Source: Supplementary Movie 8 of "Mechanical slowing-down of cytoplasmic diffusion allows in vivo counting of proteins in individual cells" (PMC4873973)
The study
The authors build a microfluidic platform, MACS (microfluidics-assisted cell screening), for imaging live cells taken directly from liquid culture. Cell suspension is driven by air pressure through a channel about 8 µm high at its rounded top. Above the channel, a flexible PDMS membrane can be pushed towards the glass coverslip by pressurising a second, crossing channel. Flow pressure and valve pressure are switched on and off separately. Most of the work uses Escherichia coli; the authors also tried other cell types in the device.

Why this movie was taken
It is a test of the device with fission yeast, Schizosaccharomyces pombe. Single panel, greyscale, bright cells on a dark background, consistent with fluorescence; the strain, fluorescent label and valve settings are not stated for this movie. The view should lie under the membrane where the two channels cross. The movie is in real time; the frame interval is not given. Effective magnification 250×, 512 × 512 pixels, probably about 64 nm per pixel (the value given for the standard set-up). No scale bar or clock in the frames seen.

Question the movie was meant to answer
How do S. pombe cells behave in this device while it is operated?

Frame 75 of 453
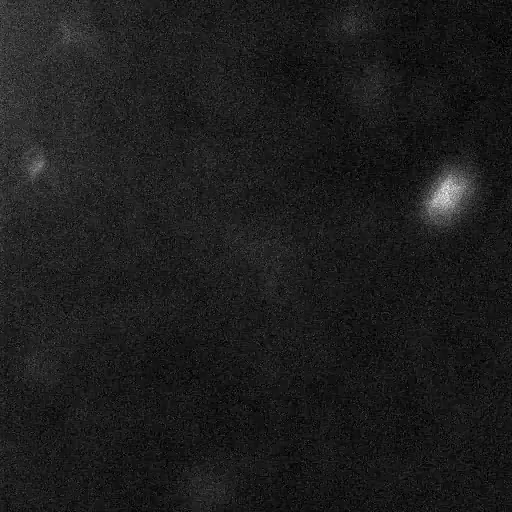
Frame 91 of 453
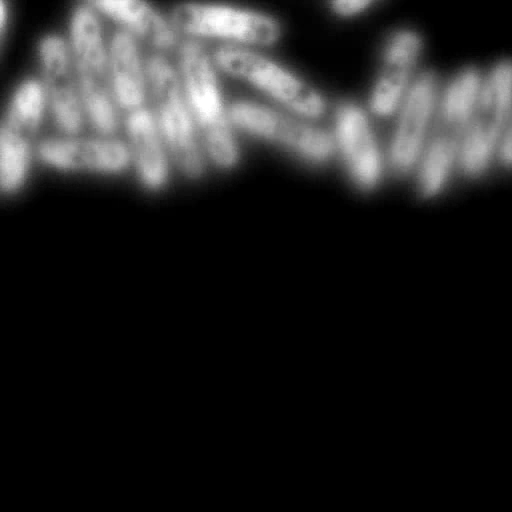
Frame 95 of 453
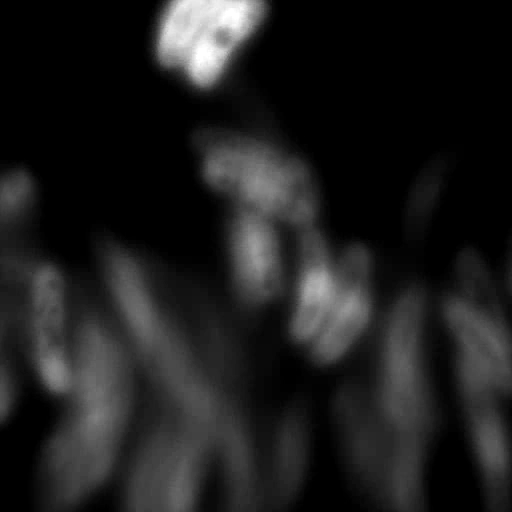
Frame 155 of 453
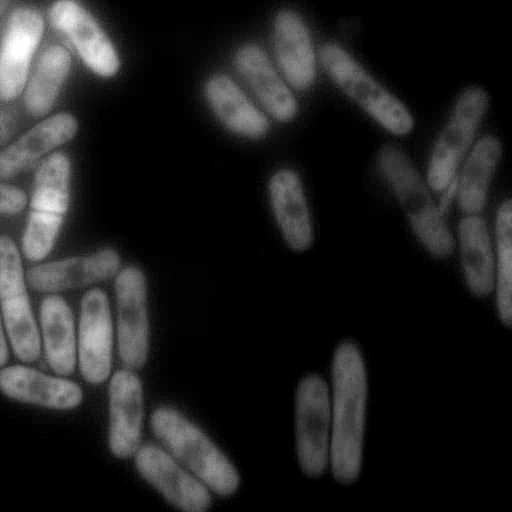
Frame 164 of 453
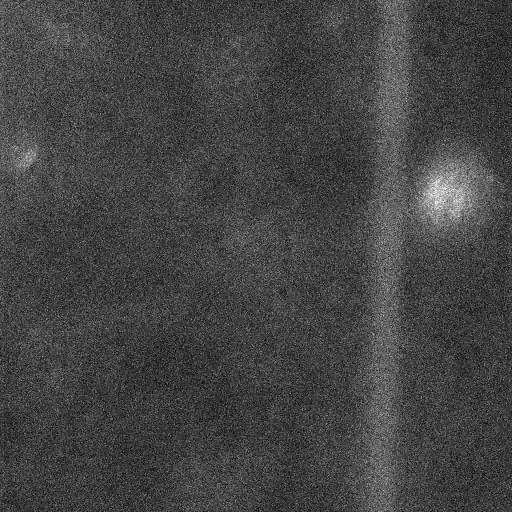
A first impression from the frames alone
Nearby trapped cells draw together after flow stops, while a distant one does not: possible attraction mediated by the bent membrane. Seen: after arrest, raft rods pivot and close the spaces between them (42, 55, 68). In the second trap a short rod crosses a gap and lies against a pair (132 to 145), while the isolated rod further down stays in place. Known: liquid squeezed from a closing gap would usually flow outward and spread cells, and bodies pressing into the same elastic sheet can attract each other. Inference: rods may dent the PDMS membrane and slide into shared dents. Local membrane slope, residual flow or cell widening could also close gaps. The notes say only that squeezing may push the rods.

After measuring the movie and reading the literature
Squeezed yeast cells often gather with neighbours
After flow stops under a closing rubber valve, many but not all fission yeast cells a few micrometres apart slide or pivot together, and the cause (bent membrane or draining liquid) could not be tested from the movie.

What this movie cannot test comes first. It shows neither the membrane nor the liquid, so it cannot say whether cells attract through bent PDMS or are carried by draining fluid. Tests with stiff beads, other membranes or membrane-height imaging do not exist in the files.

What is seen is motion of fission yeast after arrest. In the first squeeze the central raft folds up; in the second a short rod crosses a gap and joins a pair while a lone rod stays. By eye, rods rearrange in the other squeezes too, including an end-to-end pair becoming side-by-side.

I tracked 74 rods in five squeezes. Of 68 pairs starting 4-60 px apart, 42 closed, 7 opened and 19 did neither; pairs over 120 px apart showed no preference. For 15-60 px the mean approach was 12.7 px, against 0.0 +/- 3.7 when displacements were shuffled, and 9.8 px after linear drift was removed. Four of five squeezes agree; the fourth is slightly negative. At 60-120 px more pairs closed than opened (45 and 23 of 76), but the drift-corrected test is not significant. Five measured rods changed width by 1.5 px or less, so widening does not close the large gaps.

Several results speak against a simple attraction. A V-shaped pair stays open. A pair at 15 px separates. Three raft pairs do not close. One approach is one-sided: one rod travels 37 px, its partner 2 px. Of nine rods with no tracked neighbour within 40 px, five stay and four move, three of those beside untracked cells. Three of the still rods had neighbours only 42-56 px away. Thus a tendency is shown, not a law of distance.

The likeliest cause, at about one half, is that the sealing membrane traps shared liquid pockets whose shrinkage sweeps cells together. The source draws such pockets (Fig. 1e), but this is inference. Curved drainage flow is the main rival. Budding yeast end in compact clumps by eye, although cells also leave the view. E. coli show no clear loss of gaps, with slight falls in object number and median gap. These uncontrolled comparisons do not show a size effect.

The paper notes transient motion, water pockets and clumping at high density; I found no neighbour-dependent approach in what I read. Nearest opened is PMC11363220, where spheres under a vesicle attract through the membrane. What remains new is only a count for S. pombe in a PDMS valve, useful as a warning that spacing in trapped-cell images may be altered by trapping.

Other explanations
(1) Residual drainage or curved local flow carrying rods together, membrane only a passive roof: 0.3. For: Movie 1 legend says liquid is displaced and cells move transiently; rods 3K/3L travel 109 and 84 px together, squeeze 4's left raft moves as a body; one-sided approach fits. Against: approach survives affine removal in 4 of 5 squeezes, but that cannot remove curved flow. Not excluded and overlaps with pocket shrinkage. (2) Cell adhesion or linked daughters: 0.1. It may hold contacts, but not easily pull rods across 20-45 px. (3) One membrane slope moving all rods: 0.05; affine R2 beyond the mean is 0.09-0.53, so drift explains part, not all. (4) Selection of tracked cells, crowding or pair dependence: 0.05; shuffles in the same scenes give none, but pairs are not independent. (5) Rod widening as full cause: under 0.01; 1.5 px or less against shifts up to 51 px in 2A.

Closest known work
Nearest opened: PMC11363220 (passages): colloidal spheres between a deflated vesicle and a flat substrate attract through membrane deformation and form compact clusters. Same geometry and similar outcome; it measures force and models energy, whereas here there is pressurised PDMS, transient squeeze, rods, and no force or membrane measurement. PMC8379234 (passages): liquid nanopockets in bilayer graphene attract and merge through elasticity and capillarity; same pocket idea, nanometre scale, no cells. PMC4873973 (source, passages): pockets, transient motion and clumping mentioned, not attraction. PMC11358708: abstract only, not opened. Left as new: the count of neighbour approach for S. pombe in a closing PDMS valve; the mechanism is not new and not shown here. Searches covered open-access titles and abstracts only.

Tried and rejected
Watershed segmentation merged touching rods, so rods were seeded by hand. Tracker failure repaired; tracks 1K, 4J, 5J, 5K dropped; some rods in each scene untracked. First width script failed, rerun. Gap counts of 0.1-0.75 cell widths in S. pombe fell in 5 of 5 holds (6-3, 10-4, 9-7, 10-2, 5-4), object counts in 4 of 5 (7-7, 14-10, 13-11, 17-8, 10-9), but median gaps do not fall consistently (0.24-0.24, 0.43-0.37, 0.65-0.70, 0.50-0.86, 0.50-0.28); threshold and focus dependent, not relied on. E. coli: object counts 41-35, 20-19, 29-26 and median gaps 0.76-0.71, 0.97-0.88, 1.12-0.81 fall slightly, against a clean negative; its small displacement (median 1.0-1.4 px) is biased to slow, well-matched patches and starts a few frames after closure. S. cerevisiae: earlier use of 6 objects to 1 (243-247) and largest share 0.22 to 0.96 (319-335) withdrawn as proof, since cells leave the field; once held, clump solidity barely changes (frames 325-335, 0.88-0.91; 174-182, 0.88-0.91; 92-104, 0.80-0.80).

